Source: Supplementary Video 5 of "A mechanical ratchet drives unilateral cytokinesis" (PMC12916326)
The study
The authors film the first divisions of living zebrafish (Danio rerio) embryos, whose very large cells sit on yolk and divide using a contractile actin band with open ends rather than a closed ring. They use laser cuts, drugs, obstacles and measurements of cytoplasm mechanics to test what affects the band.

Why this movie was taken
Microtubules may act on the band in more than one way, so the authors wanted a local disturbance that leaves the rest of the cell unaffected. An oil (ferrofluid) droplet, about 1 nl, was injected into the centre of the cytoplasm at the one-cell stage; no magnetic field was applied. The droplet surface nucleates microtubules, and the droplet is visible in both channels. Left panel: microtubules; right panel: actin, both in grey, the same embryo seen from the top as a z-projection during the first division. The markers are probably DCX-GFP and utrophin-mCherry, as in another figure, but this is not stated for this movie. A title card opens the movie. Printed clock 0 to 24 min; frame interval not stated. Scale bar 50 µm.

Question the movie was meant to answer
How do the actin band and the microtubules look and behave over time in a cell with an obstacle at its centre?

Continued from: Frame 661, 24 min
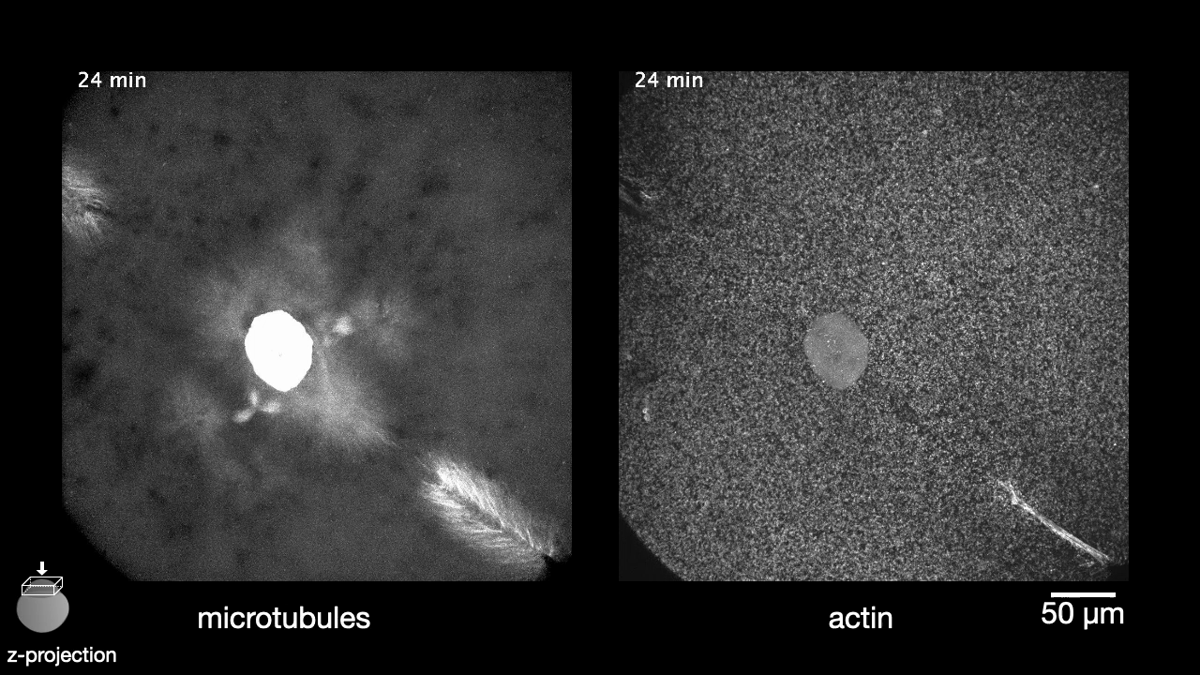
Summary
The zebrafish embryo divides by letting asters mark a midplane, where cortical actin forms an open-ended band that spreads outward as it cuts inward. Between 0 and 3 min, two microtubule tufts beside the oil opened into asters. By 5 min the asters met along a microtubule-poor seam. At about 6 min actin gathered above the oil, in line with the seam, and at about 7 min this strip parted, one end drawing back nearly 30 µm to the oil's edge. The two arms then extended outward, at roughly 20 to 25 µm per minute per end until 9 min, 18 until 13 min and 13 until 16 min, trailing the seam. Feathered microtubules later lined the furrow. From 17 to 19 min a mitotic front spread from the centre, dimming cortical actin and removing asters, while paired foci, probably centrosomes, brightened. The inner ends of the band, with the feathered array, then retreated outward, speeding up from about 5 to 10 to 14 µm per minute. By 24 min microtubules were regrowing around the centrosomes.

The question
With an obstacle at the centre, asters still grow and meet around it, and actin still starts a band above it. The band soon becomes discontinuous, yet while asters fill the cytoplasm (8 to 13 min) its open inner ends barely move and its arms stay straight and extend. They begin to creep outward by 13 to 16 min and retreat faster once the asters disappear (17 to 24 min), although the furrow's own microtubules persist and travel with the band. The timing suggests that microtubules filling the bulk cytoplasm hold the ends. Limits remain: furrow microtubules move outward in undisturbed zebrafish embryos too (PMC2686166), no control or stiffness measurement is shown, a projection could hide a link beneath the oil, and one arm leaves the field.

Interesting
First, the retreating arm shortens from its inner end while its outer end stays at what is probably the cell's margin. The motion is clear; whether it is release of a cut band or normal furrow maturation is uncertain. Test: track the same furrow texture in embryos without oil, and in embryos with oil held in interphase.

Second, the oil may report forces. It stretches across the furrow to about 1.5 times its width as asters grow (5 to 10 min), then rounds up by 20 min as they vanish. Asters may pull it or the furrow may squeeze it; moderately sure. Test: depolymerize microtubules or inhibit myosin while following its shape.

Third, the oil's microtubules appear to follow the cell cycle, sprouting at 17 to 18 min and spreading by 24 min; nearby centrosomes could contribute. Test: label γ-tubulin and EB1, and inhibit Cdk1.

Fourth, the second mitosis shows dense, bent bodies near the oil but no clear bipolar spindles (23 to 24 min), risking missegregation; low confidence, because chromosomes are unlabelled. Test: add a histone marker and compare central droplets, off-centre droplets and sham injections.

